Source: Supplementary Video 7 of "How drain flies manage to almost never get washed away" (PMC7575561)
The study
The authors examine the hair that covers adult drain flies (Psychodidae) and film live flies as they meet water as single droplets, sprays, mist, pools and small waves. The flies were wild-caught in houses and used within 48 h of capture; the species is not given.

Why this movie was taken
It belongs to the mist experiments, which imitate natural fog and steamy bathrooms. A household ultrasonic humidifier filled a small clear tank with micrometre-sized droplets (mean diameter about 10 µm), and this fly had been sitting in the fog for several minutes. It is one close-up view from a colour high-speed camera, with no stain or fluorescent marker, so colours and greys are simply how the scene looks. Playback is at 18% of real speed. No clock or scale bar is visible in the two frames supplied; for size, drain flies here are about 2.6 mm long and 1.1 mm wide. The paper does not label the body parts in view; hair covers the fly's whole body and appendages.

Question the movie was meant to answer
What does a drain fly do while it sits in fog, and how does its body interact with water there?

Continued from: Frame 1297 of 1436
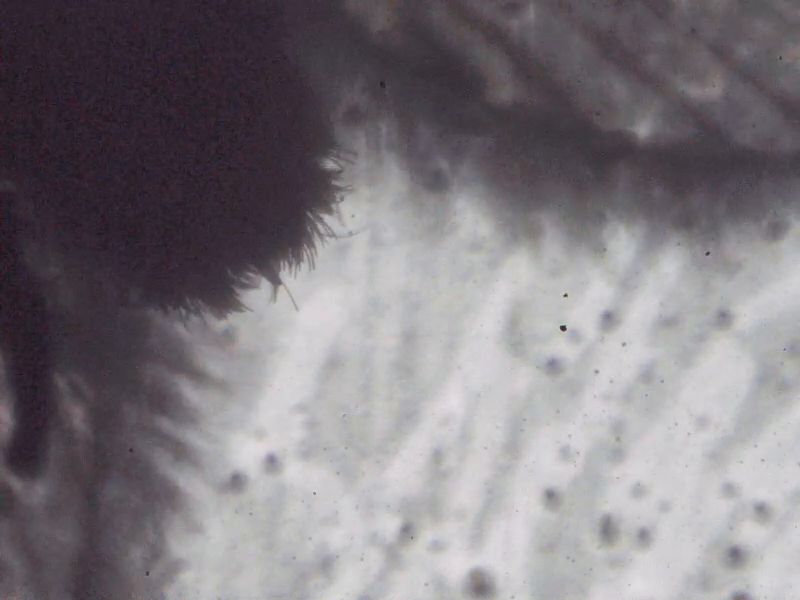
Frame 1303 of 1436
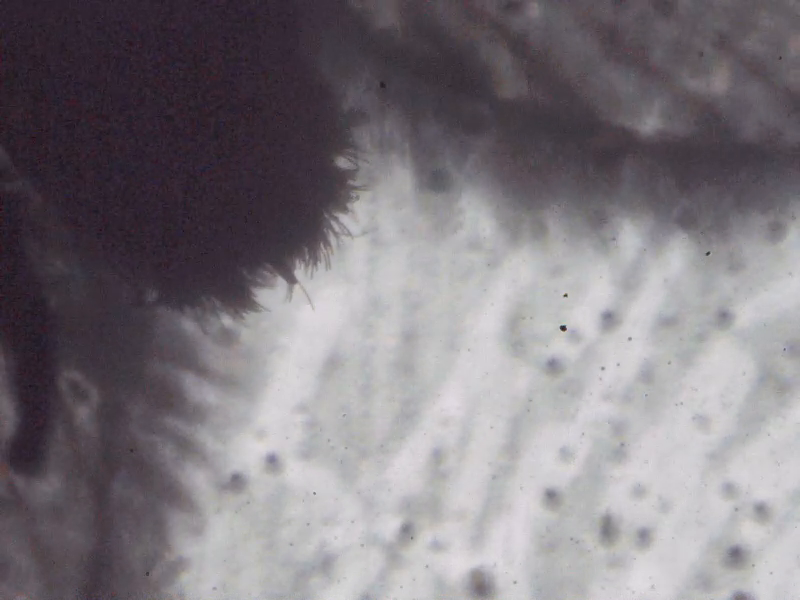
The fly jerks its body again, after the quieter end of the last rocking cycle, this time mainly sideways toward the wing side. Body tip, shaft and the hairy fringe beneath the body shift together at first by similar amounts; the fringe then falls partway back while the tip keeps its sideways gain. The rod's far end stays put while its upper part leans the same way, so legs pivoting over planted feet remain the likely driver.

The wing margin blurs and lifts away from the open background, then drops most of the way back. The body tip makes the same rise and fall at about half the height, and the lift grows with distance from the body. A small, brief turn of the whole fly explains that pattern, so a separate twitch at the wing hinge is possible but not needed. It is no full wingbeat.

Shaking off water would be a reasonable purpose, but no drop visibly leaves the wing or coat, and the beads on the flank hairs stay attached. The shaft stays about as exposed, with its bristles free and no bead at the outlet.

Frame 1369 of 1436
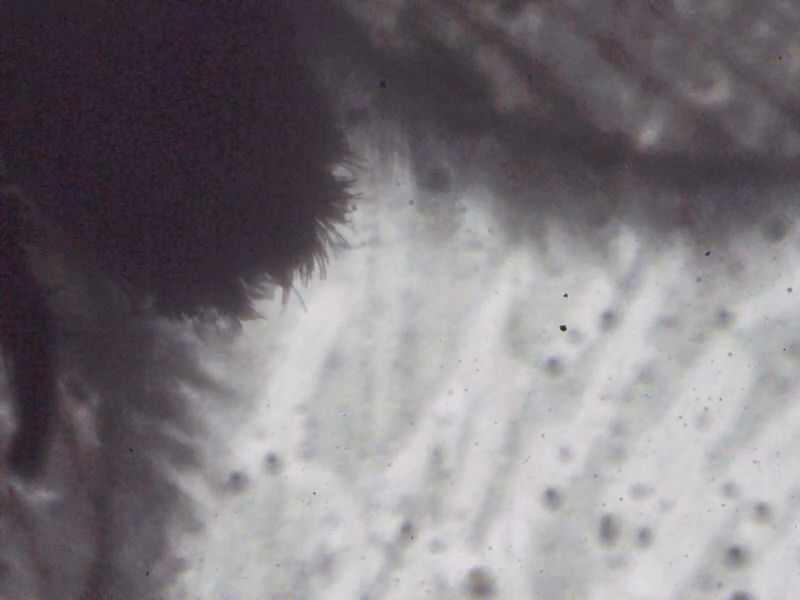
The fly quiets after its jerk and settles as one unit. The hairy wing margin sinks back over the open background, and the body tip sinks by a similar amount while easing slightly away from the wing; much of this comes early, then both slow to a creep. A body lowering on legs whose muscles relax would slow to a stop like this, and no separate settling of the wing is needed. The rod's far end again holds, as a planted foot would. The shaft ends slightly less exposed, with shorter visible bristles, through mild retraction or tilt.

Fine specks, probably fog, keep changing around the fly. The two small beads on the flank hairs remain, neither visibly larger nor running together, and no bead forms on the shaft. No second drop forms, so only one expulsion has been seen so far.

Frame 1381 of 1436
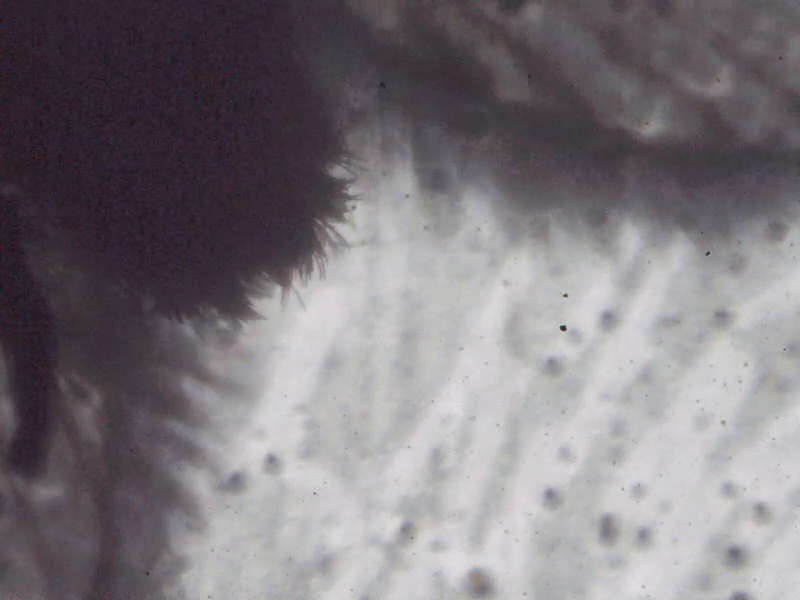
The fly jerks briefly again, so the quiet in my last note was only a pause. Wing, body tip and the hairs beneath the body all shift together within about three frames, in the direction the tip has been withdrawing; wing and lower hairs travel somewhat farther than the tip. The wing margin stays raised for roughly six more frames, then sinks partway back.

The parts recover unevenly. The body tip is back where it began by the end, while the wing and, slightly, the lower hairs remain displaced. Legs moving the whole body over planted feet explain the start, since the rod's far end barely moves. The early return of the tip could be a small tilt, or the terminal segments extending again on their own. Because the lower hairs share the wing's delay, the lag does not show that the wing moves by itself at its hinge.

The lifting margin uncovers round spots that keep their places, and no drop visibly leaves the wing. The beads on the flank hairs stay attached through the jerk, so any water-shedding purpose remains a guess. The outlet stays free of visible liquid.

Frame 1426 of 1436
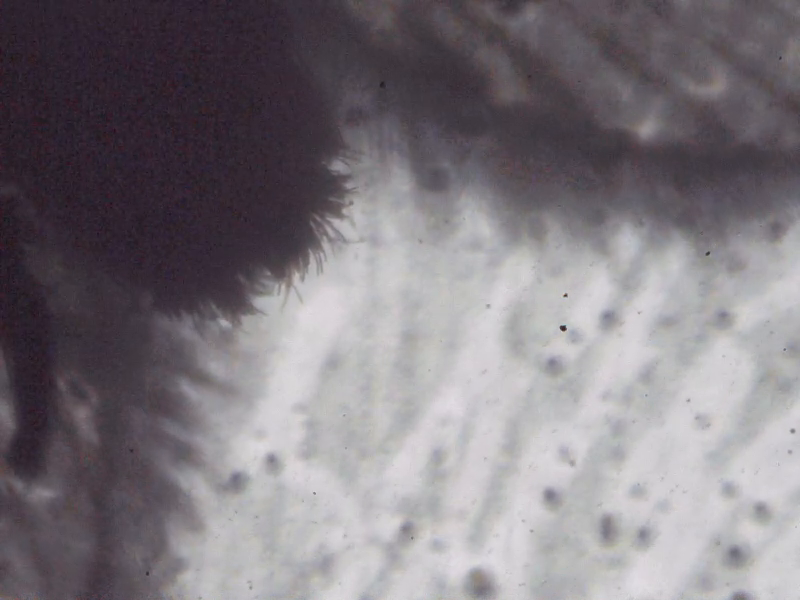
The fly mostly rests over this interval, with wing and body sinking slowly together after the last jerk. The hairy margin and the body tip ease down by similar small amounts, faster at first and then as a creep, as expected if the legs relax and the body settles. In the last few frames the tip hairs and fine bristles pull in toward the body while wing and lower fringe move much less. A small tilt or a slight pull on the terminal segments would both fit, and the change is too small to call the start of another expulsion.

Tiny specks, probably fog, keep changing around the fly. The two small beads still sit on the flank hairs, with no film linking the hairs around them. The coat therefore holds captured fog as separate droplets and does not flood in this still phase, consistent with a largely passive defence. The one expelled drop remains the only water seen leaving the fly, and its source was probably internal, so it shows the fly getting rid of body fluid, not shedding fog.

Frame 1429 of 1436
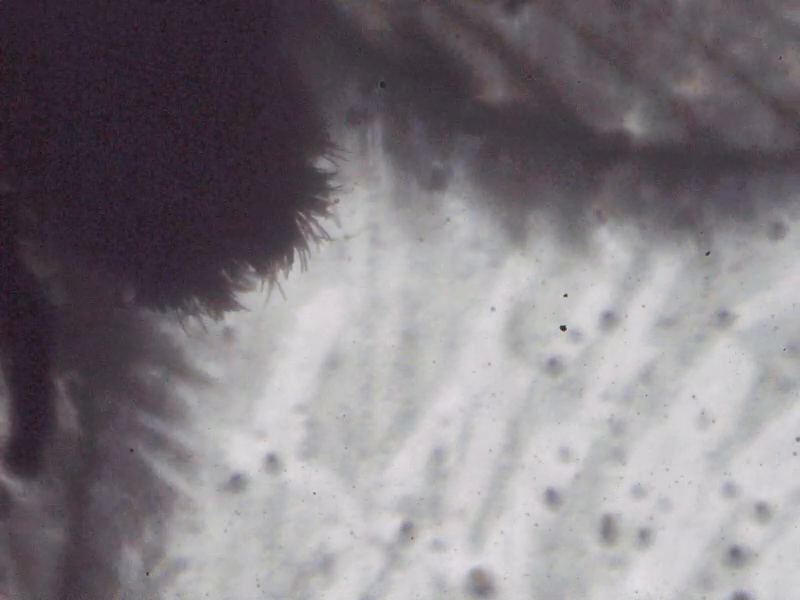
The fly breaks its rest with another quick whole-body shift, this time almost purely sideways, away from the wing. Tip, flank hairs and the wing's bright patches travel by similar amounts, and the blurred hairs beneath the body move slightly farther. Because wing and body move together, leg muscles pulling or tilting the whole body remain the likely driver. The rod's far end again keeps its place, as a planted foot would.

The drawing-in of the tip hairs at the end of my last interval ran in a different direction and was hardly shared by the wing, so it was probably a separate small retraction or tilt just before this shift.

The retreating lower fringe exposes a blurred spot that stays put, probably another drop on the tank wall. The beads on the long flank hair and beside the tuft travel with their hairs and stay attached. No drop visibly leaves the fly, so shaking off water remains a guess.

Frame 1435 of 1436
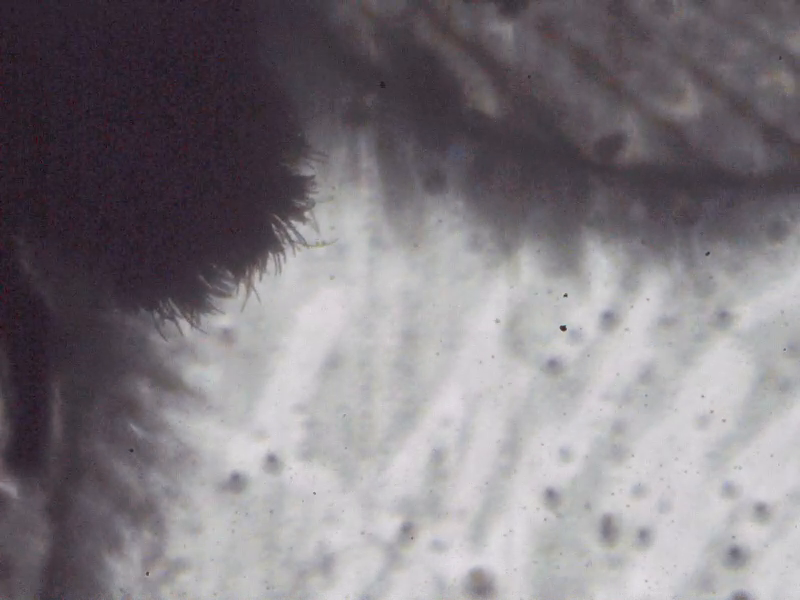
The fly carries its whole-body shift further as the movie ends, and the motion is now mainly a small turn. Body tip and lower hairs continue sideways away from the wing, while the wing moves less sideways and sinks over the open background, much farther than the tip drops. A rotation of a few degrees about a point out of view accounts for most of this, and some settling of the wing at its hinge could be added. The movement slows to a drift. The rod's far end again barely moves, so leg muscles acting over planted feet remain the likely driver.

As the dense wing margin slides down, a dark spot becomes visible through the thinner membrane and holds its place, as a drop on the tank wall would.

The slender shaft itself stays hidden among the hairs, through retraction or tilt, though its two bristles still project. The turn brings the long flank hair into sharper focus and shows several small beads along it, with the larger bead still beside its tuft. Neighbouring hairs stand apart with no film, and no bead visibly leaves. In the coat in view, fog has been caught as isolated droplets on hairs without flooding, and the posture changes visibly shed none of it; the single expelled drop remains the only release seen.

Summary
The fly's dense coat of cuticular hairs stays open in fog. Edge hairs remain separate, without a film, from frame 1 to 1435. It is not free of water, however: from about 1219 small round beads, roughly 13 to 20 µm across, sit on a long flank hair and beside a tuft, move with the hairs and stay attached to the end. Against this background the body tip, probably the abdomen, works actively. A slender shaft with two bristles begins to emerge by 181 and is extended by 361. A smooth bulge hides it by 541 and becomes a clear, nearly complete sphere by 784, while the body wall is pushed outward. The drop separates between 784 and 787, leaving no visible thread. The tip then retracts, re-exposing the shaft by 967, probably through muscle action or falling blood pressure. From about 1135 to 1435 the fly alternates rest with quick shifts in which body and wing move together, probably leg-driven. If playback is 30 frames per second, a frame is about 6 ms of real time, so drop growth took roughly 1.5 s.

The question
Largely answered. In fog, this fly mostly sits still, expels one drop (541–787), then shifts posture. The authors call the event urination, give 0.2 mm and 0.18 m/s, and report that flies in fog often did this. The images agree on a clear drop growing at a swelling body tip and leaving without visible wetting; its chemistry and exact outlet are not shown. The coat catches some fog as isolated beads (1222, 1297, 1435) but does not flood. The movie does not show a fog droplet landing, merging or rolling off, and no movement visibly sheds fog water. Why fog should prompt urination is also not shown: water taken up by drinking or from humid air, or less evaporation, are guesses. One fly, seen in part, cannot by itself establish typical behaviour.

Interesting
1. A shaft with two bristles emerges before the drop and reappears afterwards (361, 967, 1144). It could be a male appendage, since in some psychodids surstyli bear specialised bristles [PMC4829887] or gonostyles end in two setae [PMC12627996], or a female cercus. Its presence is clear; any role in guiding or dislodging liquid is a guess. Dissection or electron microscopy, faster side-view filming and shaft removal would test this.

2. The drop leaves cleanly although surface tension should far outweigh its weight (784–787). It departs at an angle near the shaft's line, and the authors' speed exceeds what falling over that distance would give, about 0.07 m/s. Active ejection is therefore likely, though the stroke is not resolved and an air current could add to the angle. Sharpshooters use a stylus to throw drops [PMC9975225]. Faster filming with a scale and known gravity direction, and mild solvent treatment of the tip, would test for a muscular push and a non-wetting outlet.

3. The beads on the flank hairs ride through every late jerk without falling off (1222–1435). A curved hair in much the same place was bare at the start, so they were probably caught during the movie, though focus changes hide when. Droplets this light may need far stronger acceleration, such as take-off, to be shed. I am fairly confident of the beads, less so of their origin. Filming single hairs in focus from dry to fog, then during flight, would show capture, growth and release.

